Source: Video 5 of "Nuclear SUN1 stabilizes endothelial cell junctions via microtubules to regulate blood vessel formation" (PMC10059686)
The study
The authors lower or remove SUN1, a LINC complex protein of the inner nuclear membrane, in cultured human endothelial cells, mice and zebrafish, and examine vessel sprouting, cell-cell junctions and the cytoskeleton.

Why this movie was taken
It is the control for the microtubule dynamics measurements. Primary human umbilical vein endothelial cells (HUVEC) were infected with an EB3-mCherry lentivirus, then given non-targeting siRNA. EB3-mCherry (grey) marks the microtubule lattice and concentrates at growing tips. Microtubules at the cell periphery were tracked manually. Left panel: fluorescence with coloured tracks overlaid. Right panel: the same tracks alone on black, with numbered dots; colours appear to distinguish individual tracks. Spinning disk confocal, 60x objective, live at 37°C, one frame every 500 ms for 120 s (the file holds fewer frames than were acquired); clock printed in each panel. Scale bar 5 µm.

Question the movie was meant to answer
How do individual microtubule ends at the periphery of a control endothelial cell behave over two minutes, in growth, shrinkage and switching between them?

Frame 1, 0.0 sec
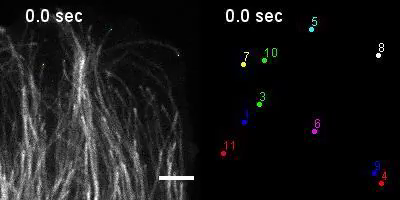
The microtubules of this endothelial cell extend toward its edge as a dense, roughly parallel array, with their fast-exchanging plus ends probably facing the membrane, as is usual in such cells. Each plus end adds GTP-tubulin while growing. If it loses that stabilising cap it undergoes catastrophe and shrinks, and it may later be rescued or pause. EB3 binds preferentially to the newly added, GTP-like region, but here EB3-mCherry also decorates the older lattice, so shrinking ends can be followed as well as growing ones.

SUN1 sits in the inner nuclear membrane and helps link the nucleus to the cytoskeleton through LINC complexes. These cells received non-targeting siRNA, so their SUN1 should be intact, and the movie sets the baseline for asking whether a nuclear envelope protein influences microtubule ends far away at the periphery.

At time zero, the microtubules crowd together and overlap in the interior, several gathering into thick bundles, then thin to separable single filaments near the margin. One filament arcs sideways to the end marked 8, perhaps deflected by the cortex or bent by actin flow. Ten ends are marked, some at the outer fringe and others deeper, but a single frame cannot show which are growing, shrinking or paused.

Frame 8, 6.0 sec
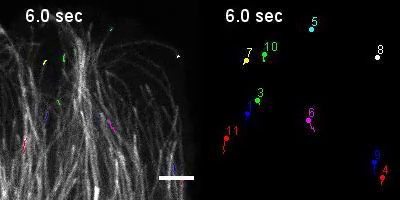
Most of the tracked microtubules are growing, adding tubulin at ends that advance toward the cell edge, which supports the earlier inference that plus ends face outward. Growth is uneven: the deeper ends 11 and 6 lengthen by about 2 µm in 6 s (roughly 0.3 µm/s), ends 9 and 1 by a little less, and ends 7 and 3 by under 1 µm. End 10 stays nearly still for about 3.5 s and then elongates, so it switches from pause to growth; end 4 also makes most of its advance late.

The outermost ends behave differently. End 5 does not move. End 8 shifts inward by only about 0.3 µm, but it sits where the arched filament reaches the margin and turns down, and no filament is visible ahead of it. The shift could therefore be slow growth around the curve or movement of the arch, rather than shrinkage. In fibroblasts, microtubules grow persistently through the interior and more slowly near the margin, where they switch far more often (PMC4962100), so cortical contact may be slowing these two. No tracked end undergoes a clear catastrophe yet.

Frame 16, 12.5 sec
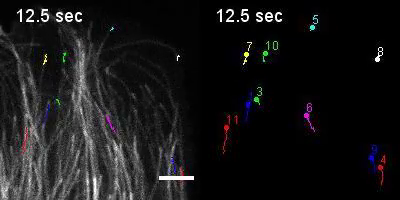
Growth is now splitting the tracked microtubules into persistent growers and ends that hesitate. Ends 11 and 4 keep adding tubulin fairly steadily toward the margin, by about 1.6 and 1.4 µm in 6.5 s (0.2-0.25 µm/s). End 1 gains about 1.3 µm, nearly half of it in the first second, then creeps before stepping forward again. End 6, among the fastest before, almost stalls until about 9 s and then resumes slowly, while end 9 also slows. End 7 catches up by about 0.8 µm.

Ends 10 and 3 barely move, so end 10's earlier growth was a short burst between pauses. At the fringe, ends 5 and 8 shift only by 0.2-0.4 µm, still compatible with cortical stalling or filament movement. No tracked end shows sustained shrinkage, so the slow ends probably keep enough stabilising cap, or bound partners, to avoid catastrophe. Neighbouring microtubules differ, pointing to local control at each tip rather than a cell-wide change in tubulin supply.

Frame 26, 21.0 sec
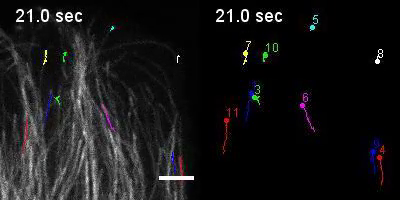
The tracked microtubules still show net growth, but in steps rather than at a constant rate. End 1 adds about 1 µm in the first 2 s (near 0.5 µm/s), then creeps. Ends 6 and 4 each gain about 1.5 µm, mostly between 15 and 19.5 s, so end 6 has recovered from its stall. End 11, previously steady, stops from about 15 to 18.5 s and then resumes, while end 9 slows after its early advance. This staggered timing strengthens the case for control at individual tips, probably through fluctuating caps, bound regulators or local obstacles.

Nearer the margin, end 7 advances about half a micron and then gives most of it back, and end 10 slips by about 0.3 µm at the close. These may be brief shortenings, but are too small to call catastrophes. End 3 shifts mainly sideways, suggesting that its filament swings rather than grows. Ends 5 and 8 remain essentially stalled.

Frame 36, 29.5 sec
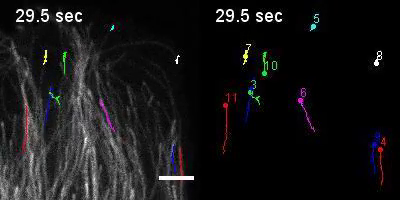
End 10 makes the first large retreat among the tracked microtubules, probably a catastrophe. After hovering within a few tenths of a micron until 28.5 s, it is about 2.4 µm farther in one second later, well past its starting point. That is nearly ten times faster than end 11 grows (about 2.1 µm in 8.5 s). The asymmetry fits loss of the GTP-tubulin cap, after which GDP-tubulin protofilaments peel apart faster than subunits can be added. However, microtubules leaving the cortex of myoblasts shrink at about 0.6 µm/s on average (PMC1971230), and an oblique filament beside the vacated path is still visible at 29.5 s. The step may therefore include a tracking correction between overlapping filaments. If it is real, the long pause probably left the cap thin, so hesitation near the margin can precede collapse as well as renewed growth.

End 10's neighbours do not retreat with it, which argues against a general pullback of the array. Ends 4 and 9 each gain about 1 µm; end 4 stalls from about 27 s. End 6 advances more slowly, by about 0.8 µm, and end 3 drifts sideways and outward. End 7 slips only about 0.4 µm, while ends 5 and 8 remain nearly still.

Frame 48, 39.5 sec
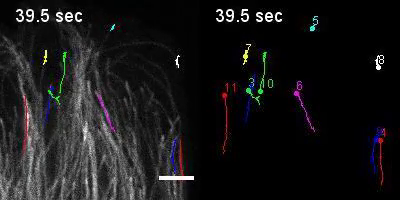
End 10 retreats in separate bouts, as if its tubulin lattice were lost in stages. After its first drop it holds still until about 33.5 s, then shortens by another 2.6 µm by 36 s, or about 1 µm/s. This second bout is resolved over several successive positions, so it is better evidence of rapid depolymerisation than the single large step before it. It then stops again and barely moves through 39.5 s, about 5 µm behind its outermost position. Shortening has therefore been arrested twice without visible regrowth, so this is pausing rather than a demonstrated rescue. In vitro, GTP-like islands in the lattice slow depolymerisation and promote rescue (PMC3260198), and CLASPs can also favour pause and rescue; something similar may be acting here. The oblique filament beside the vacated path dims but stays visible, so loss of end 10's own lattice is not independently resolved.

Other microtubules keep growing independently. Ends 11 and 4 each add roughly 1.2-1.5 µm, both fairly steadily. End 6 gains about 1.1 µm and end 9 slightly less. End 8 moves a further 0.6-0.7 µm inward. The shoulder of its arched filament is also sinking inward, so filament displacement and slow growth around the curve could both contribute. Ends 3, 5 and 7 stay nearly still.

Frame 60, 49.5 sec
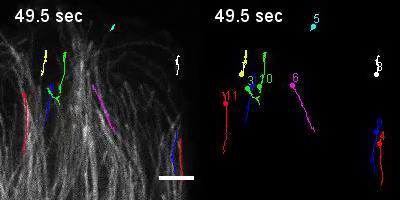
Several tracked microtubules now switch from growth or pause to shortening. End 7, long stalled, retreats about 2 µm between 42.5 and 45 s (roughly 0.9 µm/s), then settles well behind its starting point. End 11, until now a persistent grower, drops almost 2 µm between 45 and 47 s in what is essentially a single step. Steady growth may not protect against catastrophe, but so abrupt a drop within a bundle could include a manual tracking correction.

End 4 loses about 1 µm by 46 s, then regains roughly half of it by 49.5 s, the clearest rescue so far. End 11 recovers only about 0.3 µm. End 10 creeps outward by about 0.7 µm, so its arrest now looks like a slow rescue. Surviving GTP-like lattice or CLASP-type factors may let tubulin addition restart.

Ends 6 and 9 still gain about 1 µm or more, end 9 right beside shrinking end 4, arguing against a general pullback. End 8 travels inward by about 1 µm more. Filament signal now appears behind it along the margin and none is visible ahead, as expected if its plus end is growing around the edge, with some continued sinking of the arch.

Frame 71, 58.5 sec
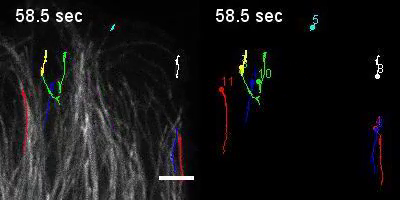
Regrowth now dominates, so microtubules that shortened are restarting tubulin addition rather than depolymerising toward the interior. End 11 shows the clearest rescue: it creeps about 0.5 µm until 53.5 s, then grows at roughly 0.35 µm/s and passes the position it held before its abrupt drop. End 7 regains about 0.9 µm and end 10 another 0.7 µm, supporting the idea of slow rescue, though end 10 remains far behind its starting point. These different speeds suggest caps rebuilt at different rates, perhaps with CLASP-like help.

End 3, earlier mostly swinging sideways, now truly elongates, adding about 2.2 µm after 53.5 s (over 0.4 µm/s) until it reaches end 7. End 6 gains about 1 µm by 57 s; its track then stops, which does not show disassembly. End 4 grows slowly, then jumps about 1.1 µm onto end 9, possibly through filament crossing or a tracking ambiguity; the underlying filaments do cross there. End 8's advance along the margin slows almost to a halt, and end 5 stays stalled.

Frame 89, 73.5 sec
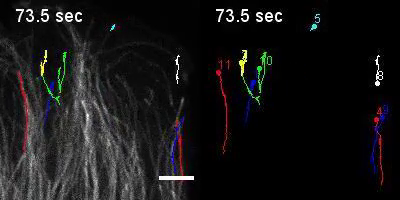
The microtubules remain in slow net growth, and the ends rescued earlier keep rebuilding rather than collapsing again. End 11 adds about 2.5 µm, slowing from roughly 0.23 to 0.1 µm/s as it nears the margin. End 10 gains almost 2 µm, mostly before 66 s, and has recovered more than half of its lost length, which supports a true rescue. End 7 regains about 0.8 µm in small steps. This slowing would fit cortical resistance or fewer growth-promoting factors at the tips, though neither is visible here.

Ends 4 and 9, superimposed at first, separate after 61 s and each advance by over 1 µm, with their sides exchanged. The two filaments probably cross, although swapped track identities would look the same.

End 8 holds until 68.5 s, then moves about 0.7 µm farther along the margin by 71 s, close to 0.3 µm/s, a typical growth speed. Its arch has nearly settled, so growth now explains the movement better than displacement of the filament. Faint cytoplasmic EB3 beside it has spread outward by about a micron since 40 s, suggesting that the edge is protruding; a retracting edge is therefore not pushing the end inward. End 5 and the end between 7 and 10, probably end 1, stay paused.

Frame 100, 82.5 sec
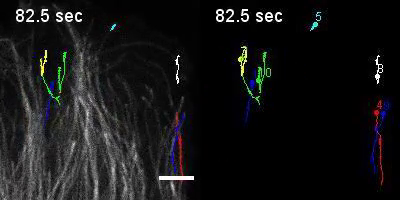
End 10's microtubule probably undergoes a second catastrophe, showing that rescue returned it to a dynamic state rather than stabilising it. Its end stays nearly still until 79.5 s, slips about 0.4 µm, then retreats about 1.4 µm between 81 and 82.5 s (roughly 0.9 µm/s), close to the second bout of its earlier retreat. Again a pause comes first, which fits a thinning GTP-tubulin cap. It fails about 2 µm short of its earlier outermost position, so one fixed barrier there cannot explain both events.

Nearby microtubules do not retreat with it. End 7 creeps outward by about 0.5 µm, and the end between them stays paused. Ends 4 and 9 gain about 1 and 0.5 µm. End 8 reverses, withdrawing along the margin toward its arch by almost 1 µm between 73.5 and 77 s, then pauses. Because this microtubule points around the edge, the reversal is probably a brief shortening, although at roughly 0.25 µm/s it is slow for depolymerisation and the arch may have shifted slightly. Tracking of end 11 stops after 75 s, which is not evidence of disassembly.

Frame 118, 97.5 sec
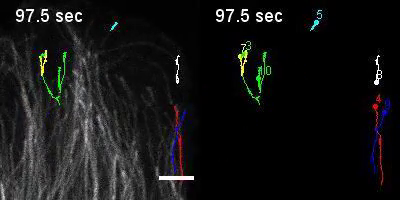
End 10's microtubule completes another shortening-and-rescue cycle. After edging out by about 0.3 µm, it loses roughly 1.3 µm between 85 and 87 s, most of it within one second (at least 1.1 µm/s). It holds until about 94 s, then regrows about 1.3 µm by 97.5 s, near 0.4 µm/s. This repeats its earlier stepwise collapse, and rescue again comes after a pause. The lattice therefore probably resists depolymerisation at intervals, through GTP-like islands or CLASP-type factors, until a new cap can form.

End 4 pauses until about 87.5 s, then grows about 0.9 µm, while end 9 beside it barely advances. End 8 resumes its advance along the margin, by about 0.8 µm from 87.5 s at under 0.1 µm/s. Filament signal reappears behind it while its arch stays put, which fits slow rescue and regrowth after its brief withdrawal. The nearby edge, protruding earlier, draws back by nearly a micron, so the end does not simply follow it. Ends 7 and 3, previously superimposed, become separable with little net growth, suggesting lateral filament movement. End 5 shifts outward only a few tenths of a micron; end 1's track stops after 95 s, which does not show disassembly.

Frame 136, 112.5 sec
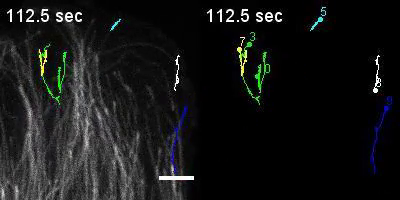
Slow growth now dominates among the tracked microtubules, with no new fast collapse. End 3 is paused until about 105 s, then adds roughly 0.75 µm in 2.5 s (near 0.3 µm/s) before slowing and veering sideways. End 7 gains almost 1 µm, mostly after 105 s, while end 10 stays paused after its rescue. Ends 4 and 9 advance only about half a micron in small steps, and end 4 slips slightly before its track stops, which does not show disassembly.

End 8 moves inward by about 1.2 µm, mostly after 105 s, at up to 0.15 µm/s. Its filament arches over, reaches the margin and turns down behind this end, with nothing visible ahead, so the plus end is probably adding tubulin as it is steered around the cortex. In myoblasts, about a fifth of microtubules keep growing for a short time after they reach the cortex, and far more do so when EB3 is depleted (PMC1971230), so following the edge is a known, usually brief, outcome of cortical contact.

End 5 creeps outward by about 0.7 µm and its path now spans about 2 µm, so it is very slow rather than fully stalled; slow tubulin addition or outward filament movement could explain it.

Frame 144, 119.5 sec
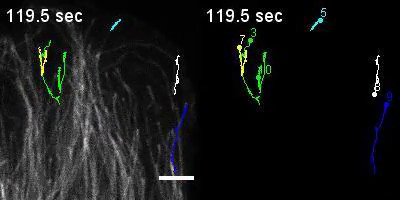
The microtubules finish the two minutes in slow growth or pause, with no new catastrophe. End 3 adds about 0.6 µm in small steps and end 7 about 0.4 µm. End 9 gains roughly half a micron, mostly after 116 s, so it is still dynamic after long hesitation. Ends 10 and 5 barely move, so end 10's latest rescue has led to a pause rather than sustained regrowth.

End 8 moves another half micron or so along the margin in the same inward direction, while the faint filament arching toward it stays in place. This favours slow growth guided around the cortex over shortening, although the tip itself is not resolved beneath its track.

Across the movie, peripheral ends grow in steps at a few tenths of a micron per second, pause often, and occasionally collapse several times faster before rescue. Their timing is mostly independent, consistent with local control. This is the baseline for SUN1-depleted cells; alone it cannot show what SUN1 contributes.

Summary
Microtubules in this control endothelial cell extend as a bundled array that thins to single filaments near the margin. Their ends lengthen by adding tubulin and probably collapse when the GTP-tubulin cap is lost; the cap itself is not visible. During the first 28 s most tracked ends grew in uneven steps, typically 0.2-0.5 µm/s, while ends near the fringe hesitated. End 10 then retreated in two bouts (28.5-29.5 and 33.5-36 s), losing about 5 µm: a single step of 2.4 µm within one second, then about 1 µm/s. Ends 7, 11 and 4 shortened between 42.5 and 47 s, and all regrew by 58.5 s. End 10 recovered slowly, retreated again from 81 to 87 s, and was rescued after a pause (94-97.5 s). End 8 advanced along the margin, withdrew briefly (73.5-77 s) and advanced again. From 97.5 to 119.5 s, slow growth and pausing prevailed. Neighbours rarely switched together, so control probably acts at individual tips. The long bundles largely stayed in place throughout, so this turnover occurs on an otherwise persistent array.

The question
Peripheral ends spend most of their time growing in steps or pausing; fast shortening is brief, several times faster than typical growth, and usually followed by arrest or rescue. The movie answers this partly. Tracks at 21.0 s show uneven growth, 49.5 s shows shortening of ends 7, 11 and 4, 82.5 s shows end 10's second retreat, and 119.5 s shows late slow growth. About ten hand-tracked ends in one cell are too few for catastrophe or rescue frequencies. Several tracks stop early, crossings blur identities, and the abrupt steps of ends 10 and 11 occur where filaments overlap, so part of them may be tracking corrections. Small shifts may be filament movement. EB3 expression may itself alter dynamics. SUN1's role needs the depleted cells.

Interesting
1. End 10's two rescues begin within about a micron of each other. The microtubule could carry a rescue-prone patch, such as GTP-like lattice or bound CLASP, or cross a fixed structure there. Confidence is low: there is one track, and an oblique filament beside its first vacated path stayed visible for more than 20 s, so its identity is uncertain. Imaging CLASP and mapping rescue sites over many cycles of isolated filaments would test it.

2. End 8 travels over 5 µm along the margin as the tip of an arched filament. Filament signal appears behind it and none is visible ahead, so it is probably growing around the cortex. Sinking of the arch adds to the movement in the first minute, and one reversal looks like brief shortening. Confidence in growth is fairly high, in cortical guidance moderate. Sparse tubulin speckles would separate growth from sliding, and a membrane marker would locate the cortex.

3. End 5 creeps outward only about 2 µm in two minutes, mostly after 80 s, without a visible collapse. It may be captured at the cortex and advance with the cell edge, or add tubulin very slowly. In myoblasts, captured ends dwell near the cortex for about five minutes and need EB3 to do so (PMC1971230). Confidence in the slow movement is fairly high, in the cause low. Imaging the membrane alongside it, then inhibiting actin assembly or depleting capture factors, would distinguish these.

